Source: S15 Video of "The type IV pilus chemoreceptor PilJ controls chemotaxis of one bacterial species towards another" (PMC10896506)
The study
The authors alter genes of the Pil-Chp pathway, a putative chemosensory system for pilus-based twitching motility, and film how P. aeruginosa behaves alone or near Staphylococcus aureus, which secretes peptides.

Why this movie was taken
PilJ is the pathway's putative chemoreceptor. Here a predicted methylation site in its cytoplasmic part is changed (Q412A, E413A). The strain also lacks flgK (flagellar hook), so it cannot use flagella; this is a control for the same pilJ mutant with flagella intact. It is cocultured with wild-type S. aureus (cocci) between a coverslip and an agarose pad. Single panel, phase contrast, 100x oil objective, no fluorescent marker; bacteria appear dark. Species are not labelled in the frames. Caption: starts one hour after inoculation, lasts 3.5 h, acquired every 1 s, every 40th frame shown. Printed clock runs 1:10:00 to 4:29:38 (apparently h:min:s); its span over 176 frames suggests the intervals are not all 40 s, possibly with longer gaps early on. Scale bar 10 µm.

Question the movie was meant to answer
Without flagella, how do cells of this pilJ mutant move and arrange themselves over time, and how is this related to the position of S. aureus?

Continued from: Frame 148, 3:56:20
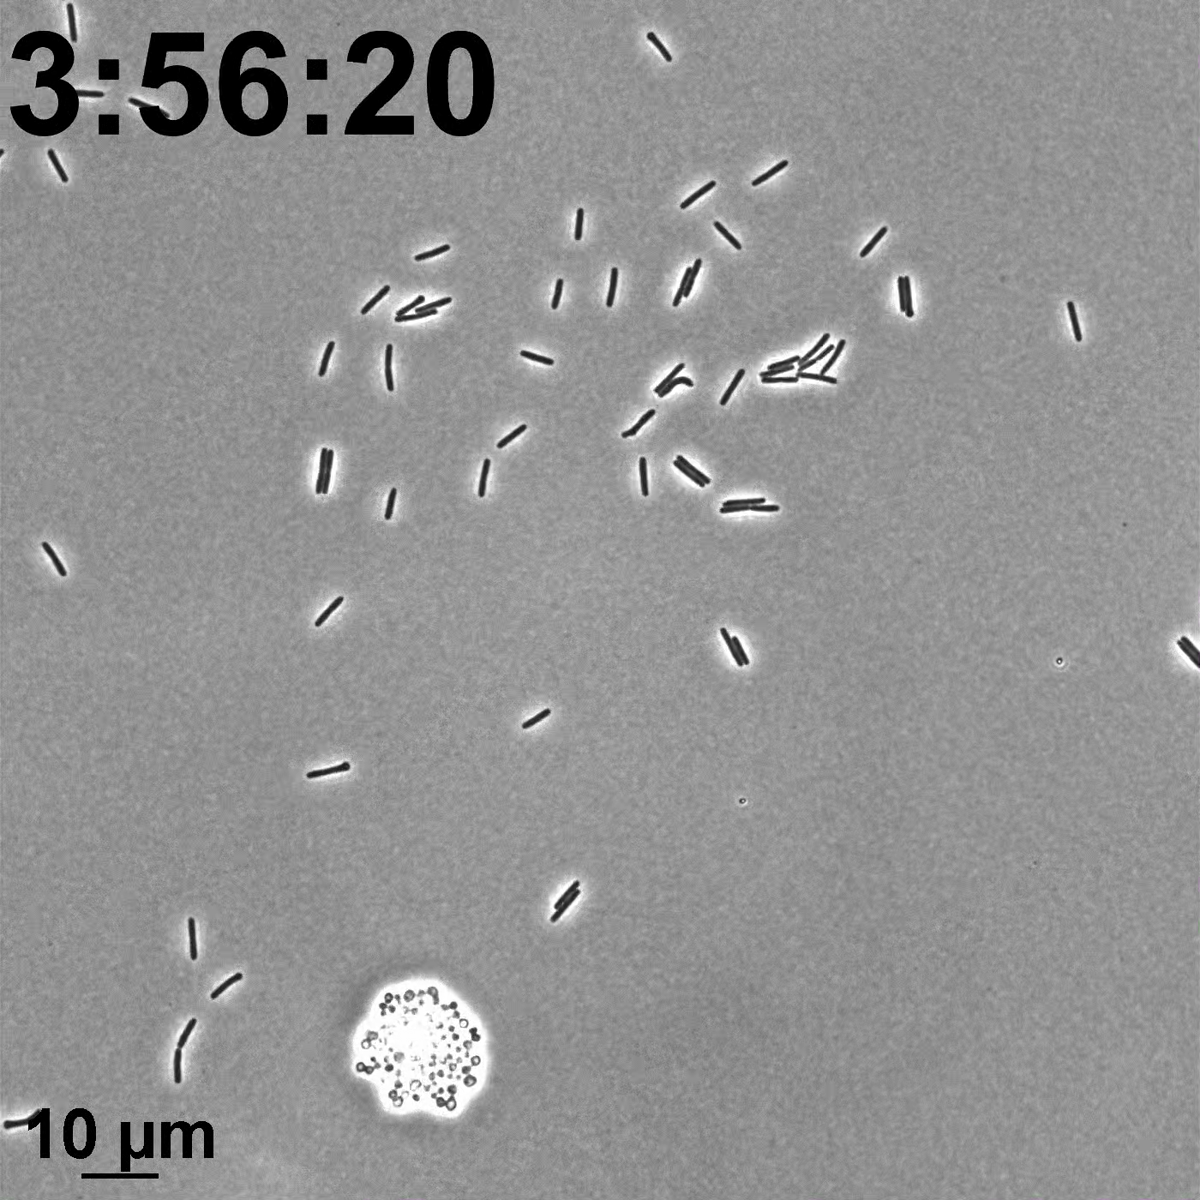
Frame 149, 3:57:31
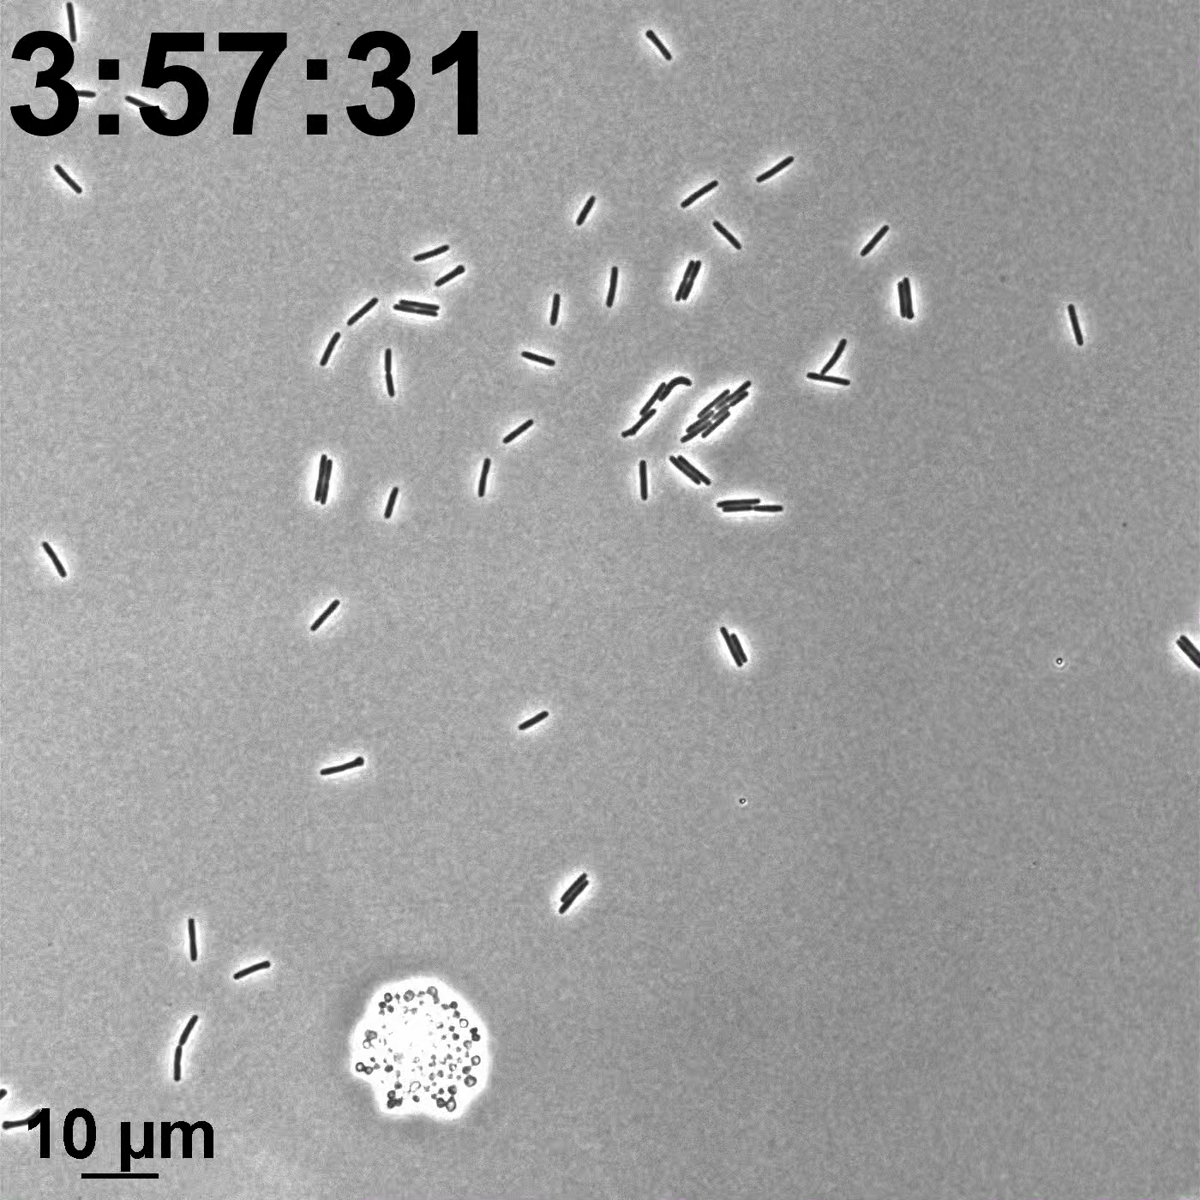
The late *P. aeruginosa* population now moves in brief, uneven bursts, with the largest raft travelling furthest. Most of the splayed raft's rods slide about 12 µm in 71 s (roughly 0.17 µm/s) and realign in parallel, leaving two behind in a V. A lone rod that lay in their path has probably been taken up. Pulling by several aligned poles, held together by side contact, could explain this. The splaying was therefore a prelude to re-forming rather than the raft's end.

A cluster of three elsewhere also sheds one rod, while the other two pivot into a side-by-side pair; a neighbouring rod shows a sharp midcell constriction.

The raft's path is partly toward *S. aureus*, but it remains about 90 µm away. Near the colony, a single rod moves about 4 µm obliquely and gets only 2–3 µm closer, to roughly 25 µm, while the pair that left creeps another 1.5 µm outward, so its stall was only a pause. These opposite moves give no clear bias. The cocci are essentially unchanged.

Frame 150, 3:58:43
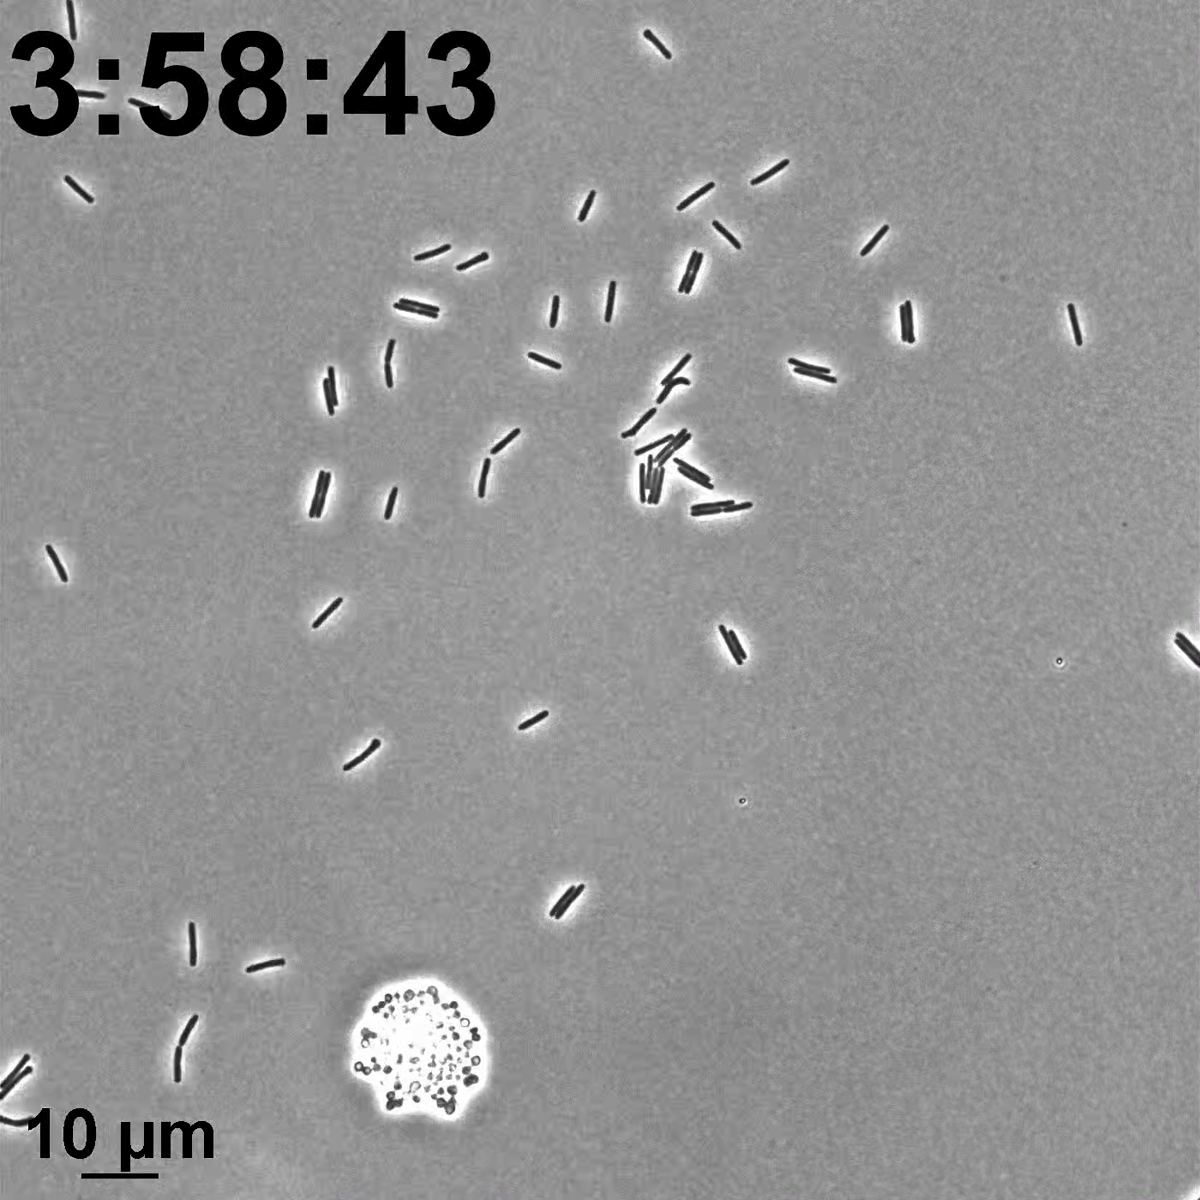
The *P. aeruginosa* rods keep trading single travel for side contact, and the largest raft breaks its alignment as it runs into neighbours. It moves about 10 µm in 72 s (roughly 0.13 µm/s, a little slower than before), meets a resting rod, and splits into two orientations; two or so of its cells probably turn to lie along that rod. Raft cohesion therefore looks like passive alignment of independently pulling cells, easily redirected by contact. Pairing works the same way elsewhere: the V left behind folds into a side-by-side pair, and two rods that lay nearly end to end travel on until the trailing one, covering about 11 µm, draws alongside its leader. A dividing rod only hinges at its septum.

The pair that left *S. aureus* now reverses, returning about 1.3 µm, and the nearby single rod also gets about 1.3 µm closer, to some 23 µm. Another rod turns and moves slightly away. These steps resemble earlier back-and-forth, so bias remains unproven. The cocci are unchanged.

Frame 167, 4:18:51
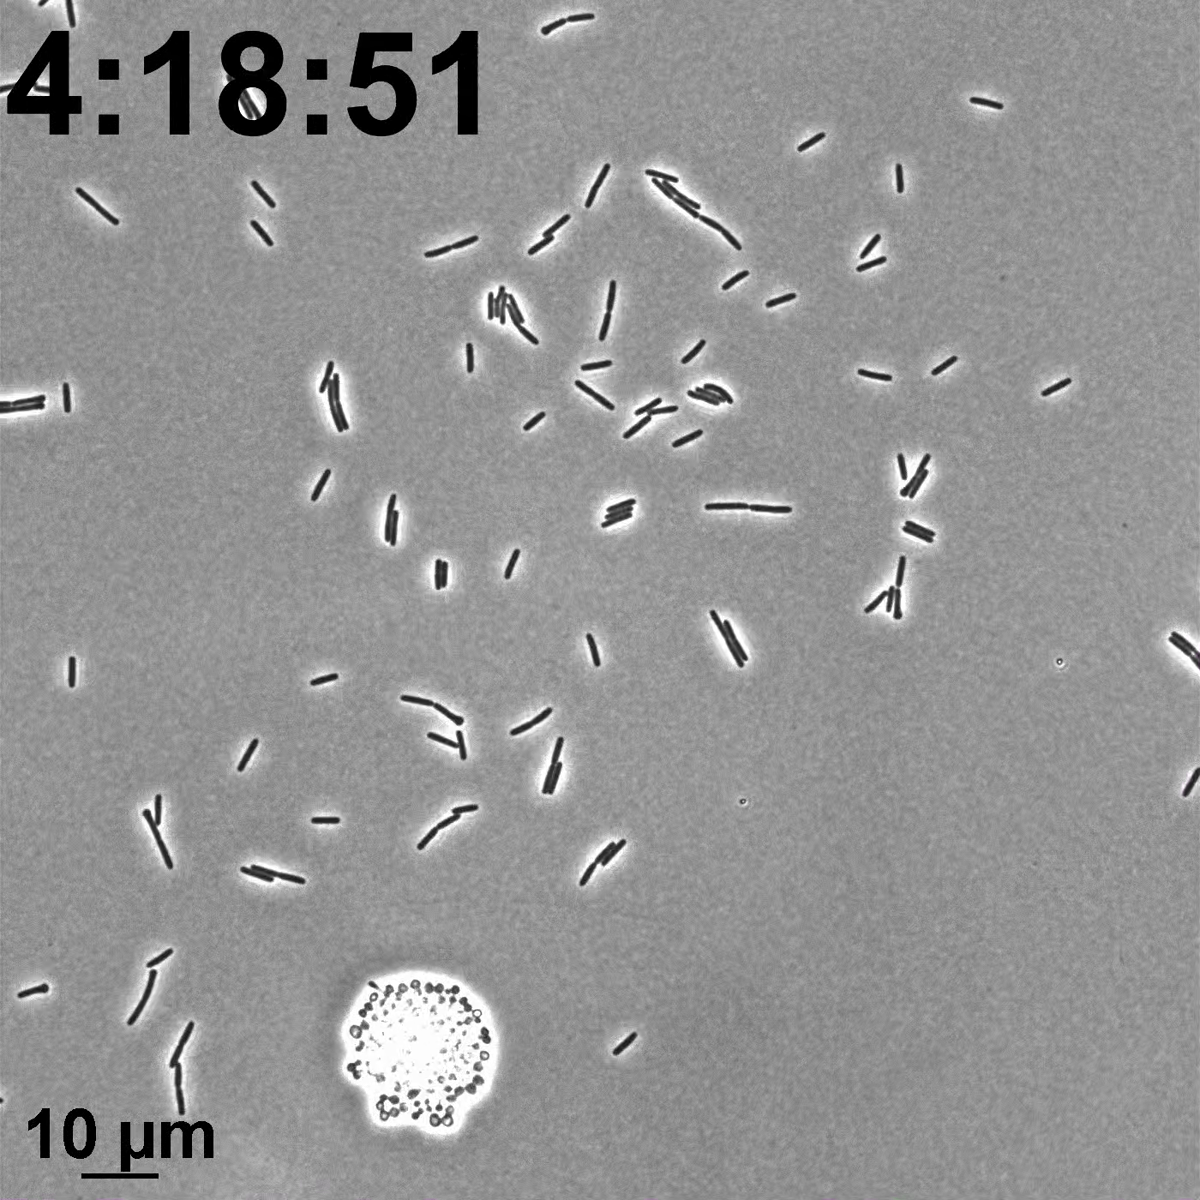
*P. aeruginosa* now makes its strongest advance toward *S. aureus*, but most movers again stop short. The split raft realigns by 3:59:54, probably taking up the resting rod, and advances as one column. A pair drops off near 4:02–4:03, while about four rods continue, so the group covers roughly 80 to 29 µm from the colony's centre by 4:05:48 (about 0.12 µm/s). It then breaks into two small groups that stall at 25–30 µm. Aligned polar pulls probably carried them; reversals or lost alignment could explain the stop.

The nearby single rod, most likely, reaches the colony by 4:02:16 and stays pole-first at its edge. Most of its length shows at first but only a stub by the end, so it is probably working in among the cocci, as rods did earlier, though halo and colony growth could hide part of it. Conversely, the pair that left drifts out to about 34 µm, and a short rod of uncertain origin passes the colony and leaves.

This strengthens the case for bias, without showing sustained accumulation. A fifth division round, from about 4:09, scatters short daughters or folds them into compact clusters. *S. aureus* still grows, to almost 20 µm across.

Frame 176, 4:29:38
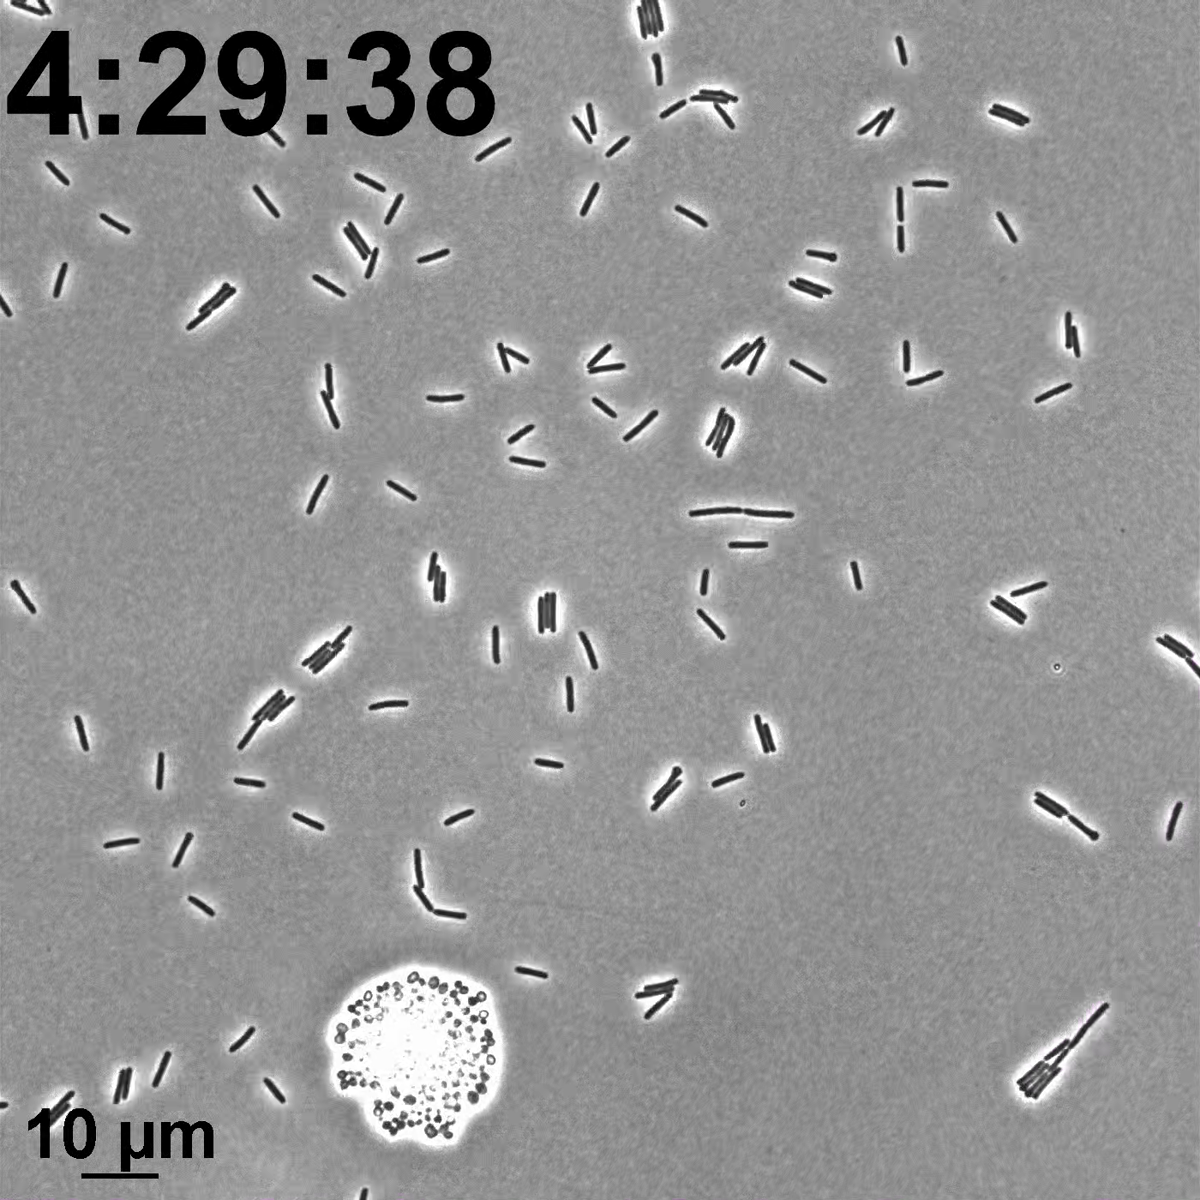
The last *P. aeruginosa* daughters separate and disperse, and rafts keep forming and breaking, so the population ends scattered rather than gathered around *S. aureus*. A fan of short rods joins its neighbours and travels about 15 µm by 4:23:34 (roughly 0.1 µm/s), away from the cocci, then splits. Aligned polar pulls probably drive such runs. Another raft enters from the edge and moves partly toward the colony, but ends about 85 µm off. One end-to-end pair only elongates.

Rods still go in and out of *S. aureus*. Only a stub shows at the earlier contact site at 4:22:23, but at 4:23:34 two rods project there end to end, and both are gone by 4:24:46. The wedged rod had therefore probably entered, grown and divided, then backed out. A second rod touches elsewhere at 4:22:23 and has vanished by 4:23:34; one shows at the far edge at 4:27:12–4:28:25, possibly the same cell after crossing. A chain of three closes from about 30 to 19 µm from the colony's centre, while a pair that came within about 23 µm drifts out to 33 µm.

The mutant can therefore approach, touch and probably enter by twitching, but any bias is weak and not sustained. The cocci still grow, to about 22 µm across.

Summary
*P. aeruginosa* lacking FlgK cannot swim, so its travel over the surface is best explained by twitching: type IV pili attach and retract, pulling a rod along its long axis. From other work, PilJ signals through Pil-Chp to adjust pilus activity and reversals; this mutant alters one predicted methylation site.

At 1:10:00 two rod pairs lay nearly still, 80–90 µm from a small *S. aureus* cluster. Rods grew and divided in roughly 35–40-minute rounds (near 1:30–1:48, 2:16–2:24, 2:57–3:02, 3:33–3:56 and 4:09–4:29), and daughters often scattered after separating. Between divisions, rods crept in short, reversible steps; later runs reached 0.1–0.17 µm/s. Side contact repeatedly made pairs and rafts of up to about seven cells, which later split. A pair touched the cocci at 3:19:48; one rod vanished among them, and short rods, probably its daughters, emerged at other points on the edge from 3:34:10. The last visible rods of this visit had left by 3:47:00. Another rod lodged at the edge from 4:02:16 and had gone, apparently as two daughters, by 4:24:46. *S. aureus* kept multiplying, its colony reaching about 22 µm across by 4:29:38.

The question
Partly answered. Without flagella, these cells still move, mostly as single rods, pairs and small, unstable rafts, and spread through the field instead of gathering at *S. aureus*. Some approached: a pair from 2:57 to 3:19:48, and a raft that stalled 25–30 µm from the colony's centre at 4:05:48. Others passed by, turned away or left. At 4:29:38 only about 5% of the rods outside the colony lie within 30 µm of its centre, a zone holding about 8% of the area, so there is no crowding. Any bias is therefore weak and not sustained, and rising cell number alone could bring rods near.

Other movies of the study, each one field at its own times, help. The same *pilJ* mutant with flagella also scatters with few rods at *S. aureus* (S14), and it splits into small groups even without *S. aureus* (S13). Scattering therefore seems to need neither flagella nor *S. aureus*. Wild-type cells instead stay in a dense raft, then line the edge of *S. aureus* (S2). Altered PilJ adaptation may explain the difference, but nothing here measures signalling.

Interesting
1. Movement surges after division (1:44–1:48, 2:18–2:24, 3:01:55). Release of the septal link may free sisters pulling from opposite poles, or new poles may gain pili. The timing is fairly clear, the cause uncertain. Label pili, track poles through division, and repeat in a *pilA* deletion to subtract growth pushing.

2. Rafts look like passive alignment of separately pulling cells: a raft broke alignment on meeting a resting rod (3:58:43), then re-formed (3:59:54), and pairs slipped past each other and back (2:10:32). I am moderately confident. Compare matrix-deficient mutants, and mix labelled piliated and non-piliated cells to see whether passengers are carried.

3. Rods seem to pass through the colony yet do not stay, while several movers stalled or turned 20–35 µm from its centre, and the cocci kept growing. Crossing is likely but its path is hidden by the halo; why rods do not stay is open. They may fail to hold direction near the source, or reverse by chance. Image the two species in separate fluorescent labels in three dimensions, measure reversal rate against distance for many colonies, with parental and peptide-deficient *S. aureus* controls, and add a viability dye.

